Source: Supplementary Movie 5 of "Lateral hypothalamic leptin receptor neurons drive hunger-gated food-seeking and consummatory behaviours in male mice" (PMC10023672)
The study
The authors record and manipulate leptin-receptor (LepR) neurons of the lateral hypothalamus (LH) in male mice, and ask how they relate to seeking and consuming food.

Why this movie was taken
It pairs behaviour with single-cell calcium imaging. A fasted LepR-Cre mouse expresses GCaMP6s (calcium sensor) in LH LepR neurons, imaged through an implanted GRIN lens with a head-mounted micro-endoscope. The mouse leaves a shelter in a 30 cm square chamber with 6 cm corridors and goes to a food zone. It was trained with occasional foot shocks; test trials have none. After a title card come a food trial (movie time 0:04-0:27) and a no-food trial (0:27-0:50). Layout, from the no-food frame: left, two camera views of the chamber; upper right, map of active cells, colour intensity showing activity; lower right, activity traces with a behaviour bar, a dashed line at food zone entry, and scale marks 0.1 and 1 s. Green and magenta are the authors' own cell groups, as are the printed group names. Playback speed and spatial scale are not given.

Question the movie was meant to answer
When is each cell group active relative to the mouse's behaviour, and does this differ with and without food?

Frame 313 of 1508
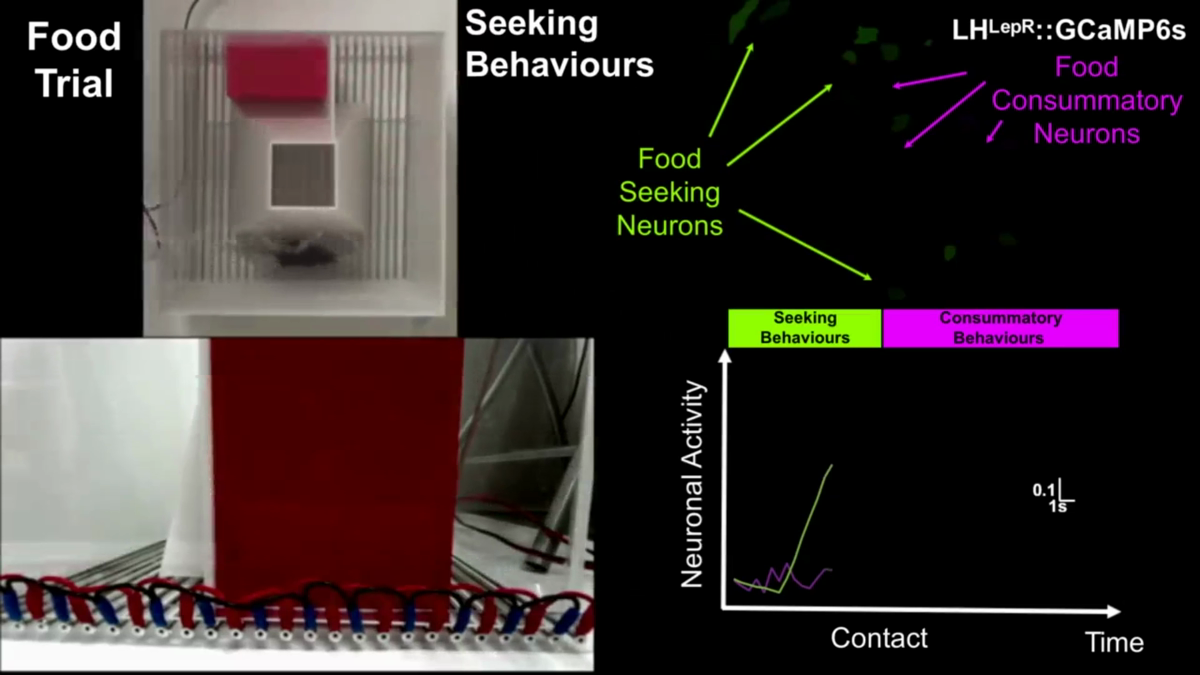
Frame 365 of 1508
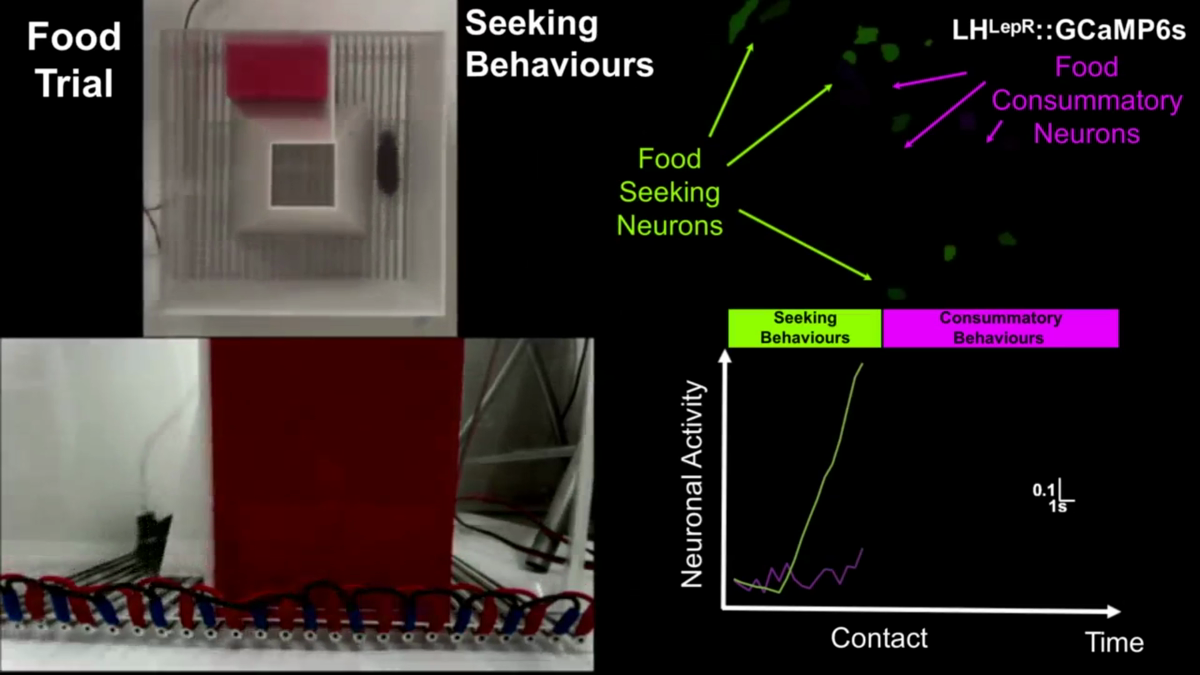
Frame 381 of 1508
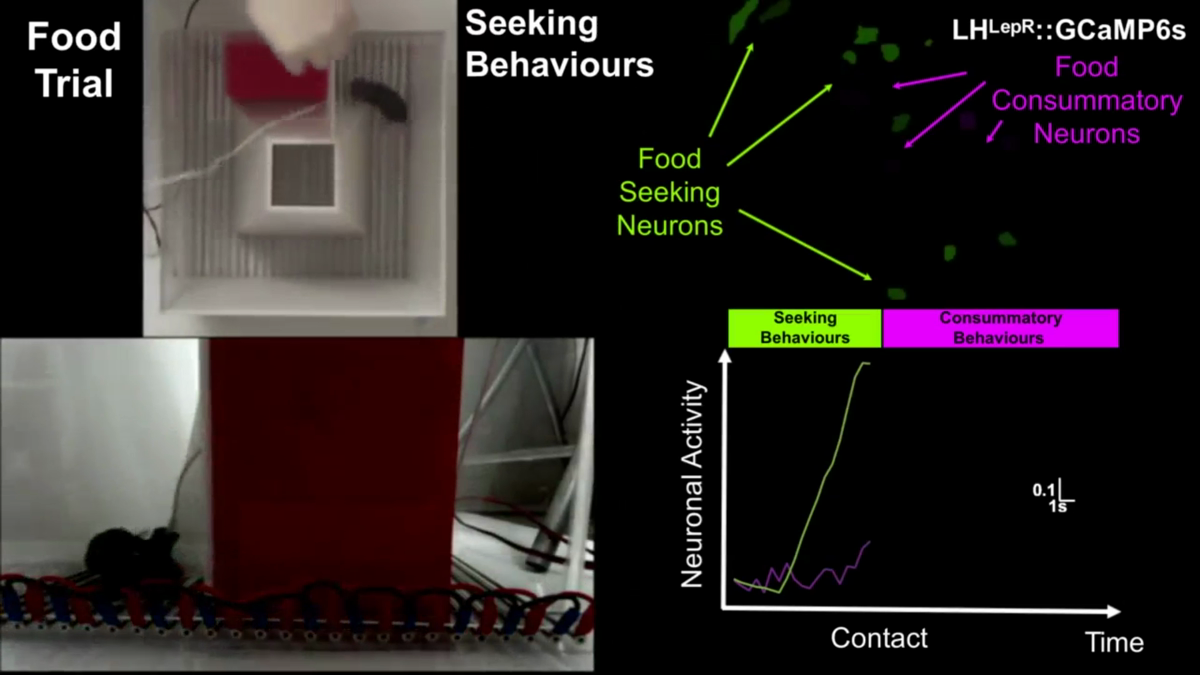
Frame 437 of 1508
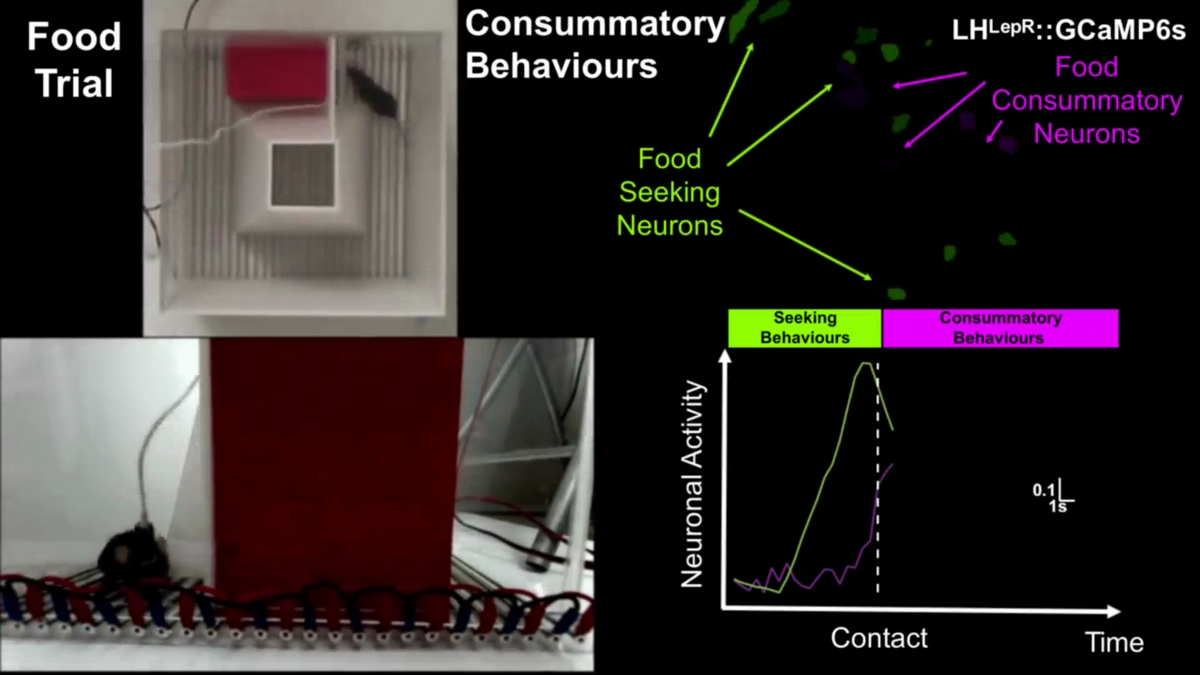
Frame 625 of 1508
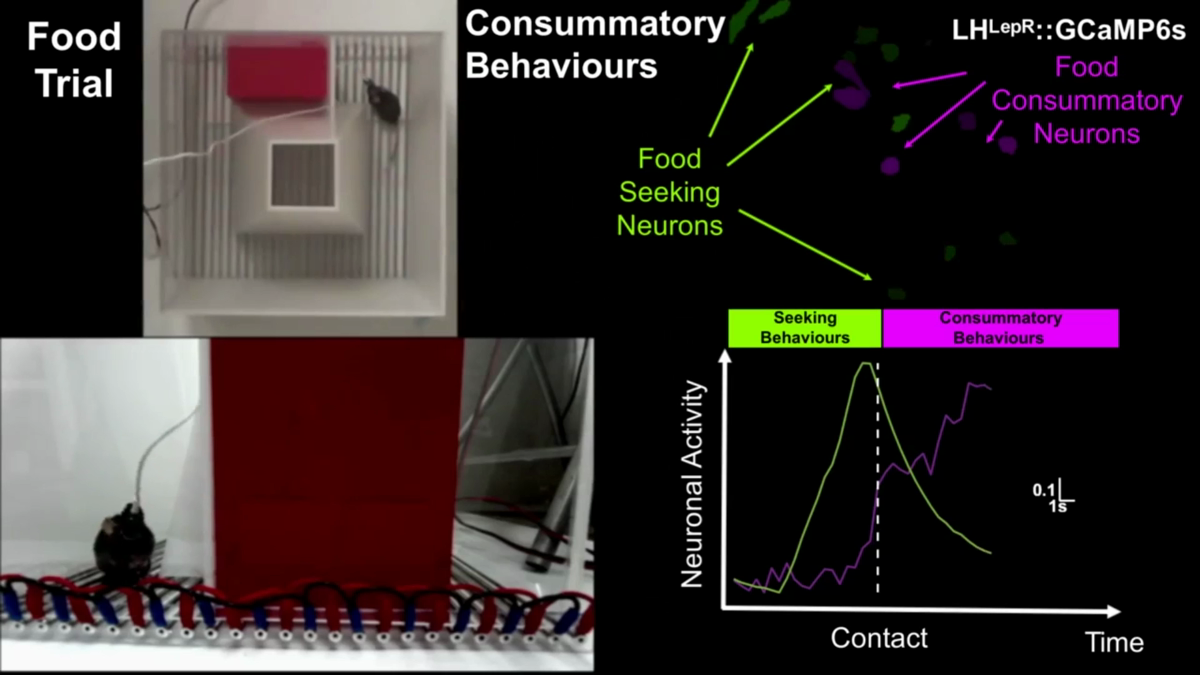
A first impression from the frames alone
Seeking cells appear to join in a repeated order, with one cell peaking around arrival. Seen: in both trials two of these cells (middle and right) brighten early in the trip (frames 215-258; 943-986). The third, nearest the behaviour bar, is barely visible then and becomes strong only near the food site (365-437; 1115). Without food it is brighter at 1115, after scored entry, than at 1072, although the group trace is already falling. The right-hand cell fades soon after entry. Inference: the smooth group ramp may partly come from staggered recruitment, with cells covering departure, travel and arrival, rather than every cell ramping together. A threshold difference along one shared ramp could explain the late onset, but less easily the late peak during group decline.

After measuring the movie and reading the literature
One food-seeking brain cell peaks late
In two trials of one mouse, ten brain cells grouped as food-seeking mostly follow a shared rise during the trip, but 1 of the 10 peaks clearly after arrival in both trials, and a fixed order of joining is not shown.

A fixed order of joining is not shown. It needs many trials per cell, and the movie holds two trials of one mouse. Over all ten seeking cells, half-maximum ranks do not carry over between trials (rho 0.15, p 0.69); 24 pairs keep their order, 15 reverse and 6 tie, and 27 of 76 possible trios keep theirs. The first reader's trio is one of those.

What was seen is nevertheless real. The middle lower cell reaches half its maximum 6.0 and 5.0 s before scored entry, the right cell 1.4 and 4.4 s before, and the near-bar cell at -0.5 and +0.2 s. Without food, the near-bar cell more than doubles (22.8 to 51.1) while the right cell falls from 29 to zero, with display noise near 0.6. This opposition was found in that trial only, but 4 of 45 pairs move oppositely in the same direction in both trials, two of them involving the near-bar cell. A single ramp read with different thresholds cannot do this. The near-bar cell is the only 1 of 10 to peak more than 0.75 s after entry in both trials.

Most of the group needs no special timing. A shared drive with a different calcium decay and gain for each cell fits 9 of 10 cells with food and 8 of 10 without at R2 of 0.84 or more. It fails for the middle cell in both trials and, without food, for the near-bar cell, whose peak it places 2 s too early. That fit is flexible, so it shows sufficiency, not cause. After the shared signal is removed, cells resemble themselves across trials (p 0.0125), weakening to 0.049 and 0.09 in other windows.

The near-bar cell may respond to events at the food site. Without food it rises about 1 s after the mouse gets there; with food its rise begins before a hand appears over the box. Cause is untested.

Fig. 3g-i and Fig. 1f plot such variety without ordering cells by time, while Supplementary Fig. 4 features cells peaking near arrival. Sequentially active LH populations within feeding bouts are known (PMC11502232). What is left is a small example in LepR cells during approach; ranking cells by onset in odd trials of the deposited data and testing even trials would decide it.

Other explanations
1. One ramp read with different thresholds. For: one dominant component. Against: monotone read-outs cannot move oppositely, yet 12 and 15 of 45 pairs do. About 10% as full account.

2. One drive with different decay times and gains. For: fits 9 of 10 and 8 of 10 cells at R2 of at least 0.84. Against: misses the near-bar cell's late no-food peak by 2 s and fits the middle cell poorly in both trials. The fit is flexible and several decay times sit at its limits (0.3 or 12 s), so it is not proof. About 35% as full account.

3. Near-bar cell signals food-zone events, not a travel step. For: without food the mouse has its head at the zone by frame 1060 and no hand is seen in the frames viewed (1045-1150); the cell rises mostly from 1093, about 1 s later. With food a hand is visible at 379-403. Against: with food the cell is already 33 at frame 365, before the hand is seen (absent at 370). About 40%; compatible with the main account.

4. Mixed labels. Class rules use trial-average activity at contact and last moment, not onset; UL2 and c900 are brightest during food consumption in this food trial. Likely contributor.

5. Display or clock artefact. Against: opposite steps of 20-30 levels with noise 0.6. The best-matching seeking cell lags the drawn line by 12 and 25 frames, a consummatory cell by -4, so absolute times may be off by about 0.8 s; comparisons between cells on the map are unaffected.

6. Source-extraction cross-talk: not testable from a rendered map.

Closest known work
PMC11502232 (passages opened), nearest: LH units cluster into populations sequentially active at feeding onset, early, late and offset. Same: LH cells cover successive phases of a food behaviour. Differs: electrophysiology, the feeding bout, no LepR restriction. Left as new: cell-to-cell timing among ten LepR seeking cells during the trip and at an empty food site, as a two-trial example only.
PMC12586148 (passages opened): single-cell LepR LH imaging with food-zone and safety-zone responses; cites subpopulations for approach and consumption. No single-cell order in the passages read.
PMC7430996 (passages opened): LH Vgat food-approach pattern drifts over bouts, feeding pattern stable; a caution against a fixed order.
PMC10023672 (source, opened).
PMC6619795 (abstract only).

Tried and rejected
First UL1 mask without food included the white title; remade. The food trace was clipped in early crops; refitted from a higher crop. Seven timing measures were compared; only the activity centroid reached p 0.02, and it includes decay, so it is not relied on. Quarter-maximum ranks gave rho 0.53-0.66, p 0.04-0.11 by window. A skin-colour count for the hand failed its positive control (zero while the hand is visible) and was replaced by viewing frames. The earlier statement that decay differences are unlikely was narrowed after the shared-drive fit.

